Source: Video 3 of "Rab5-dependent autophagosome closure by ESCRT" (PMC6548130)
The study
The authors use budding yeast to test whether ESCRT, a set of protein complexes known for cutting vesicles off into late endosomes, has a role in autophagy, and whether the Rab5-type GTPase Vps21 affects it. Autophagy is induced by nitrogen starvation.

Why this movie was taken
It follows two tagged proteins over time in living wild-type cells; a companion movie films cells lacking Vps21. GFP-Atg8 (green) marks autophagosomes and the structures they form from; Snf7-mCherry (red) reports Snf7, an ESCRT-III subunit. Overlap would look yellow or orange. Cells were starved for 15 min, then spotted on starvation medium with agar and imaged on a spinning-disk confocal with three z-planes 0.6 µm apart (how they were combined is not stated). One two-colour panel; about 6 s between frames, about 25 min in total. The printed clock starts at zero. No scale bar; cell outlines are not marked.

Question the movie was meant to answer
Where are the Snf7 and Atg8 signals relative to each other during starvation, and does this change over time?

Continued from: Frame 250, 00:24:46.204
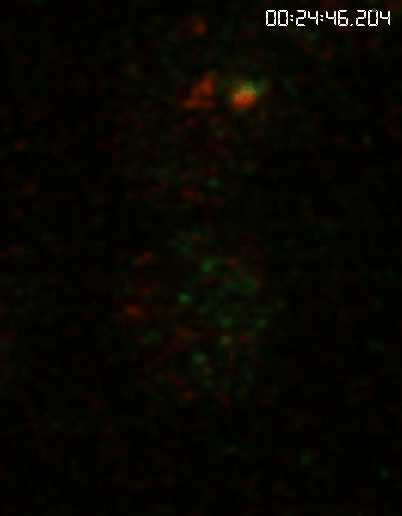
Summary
In nitrogen-starved yeast, Atg8 coats the growing phagophore, whose rim must close by membrane fission before the autophagosome fuses with the vacuole. Snf7 polymers cut similar necks at late endosomes. At clock zero one Atg8 punctum stood without detectable Snf7. In the lower cell a small Atg8 structure met Snf7 at 0:43–1:07; in the upper cell the two paired from 4:06 to about 7:05, alternating between side contact and overlap. The lower cell paired again at 7:11–7:51, 11:35–13:20 and 15:25–17:50. Other Atg8 structures spent minutes apart from Snf7, as around 13:19–15:19. Late upper contacts formed and broke at 21:14–22:17, with overlap again at 24:46. Atg8 often faded and reappeared nearby, so movement through depth explains most losses at least as well as closure, Atg4 release or fusion. The exception may be the lower cell, where Atg8 paired with Snf7, was lost near 17:50, and diffuse Atg8 signal then built up on one side from 19:44. This could be vacuolar delivery, but closure itself was never seen.

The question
The movie answers it largely. Snf7 and Atg8 are often adjacent and sometimes overlapping, and their relation changes within seconds. Atg8 bodies touch Snf7 in about 45% of sightings and overlap it in about 37%, against 16% and 13% when Atg8 is compared with Snf7 at unrelated times. Contact is rarer in the first 5 min (about 27%), then stays near 40–60% without a steady trend. Examples are separation at 0:00 and 15:01, touching at 7:11, and overlap at 7:23, 17:02, 21:02 (lower) and 24:46 (upper). This supports real but intermittent association, compatible with ESCRT-III acting at a phagophore rim. It does not show that Snf7 closes the rim, because a docked endosome would look similar. In the companion movie without Vps21, compact Snf7 is much weaker and contact is close to chance, suggesting that Vps21 is needed, though display settings may differ and few cells are shown.

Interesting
1. Snf7 often occupies one end or edge of an Atg8 body (7:11, 16:04, 16:22–16:33). It could mark an open rim or an endosome contact. The asymmetry is fairly clear, its cause uncertain. A rim marker such as Atg2, an endosomal marker and correlative electron tomography would separate these.

2. Pairs last about 110–180 s while turning and intermittently losing overlap. Single ESCRT-III assemblies on yeast endosomes last 3–45 s (PMC5665648), so a tether, a shared site or repeated recruitment is likelier than one fission event. Confidence is moderate, since other bodies could substitute unseen. Fast volumetric imaging with a vacuole marker, then tether mutants, would test it.

3. One side of the lower cell fills with diffuse Atg8 signal from 19:44, reaching about two and a half times its earlier level above background by 22:35, while the other side hardly changes. It is probably vacuolar GFP. Confidence is moderate without a vacuole marker. A vacuole dye, a GFP-Atg8 processing assay, and *atg1Δ* and *pep4Δ* controls would test it.

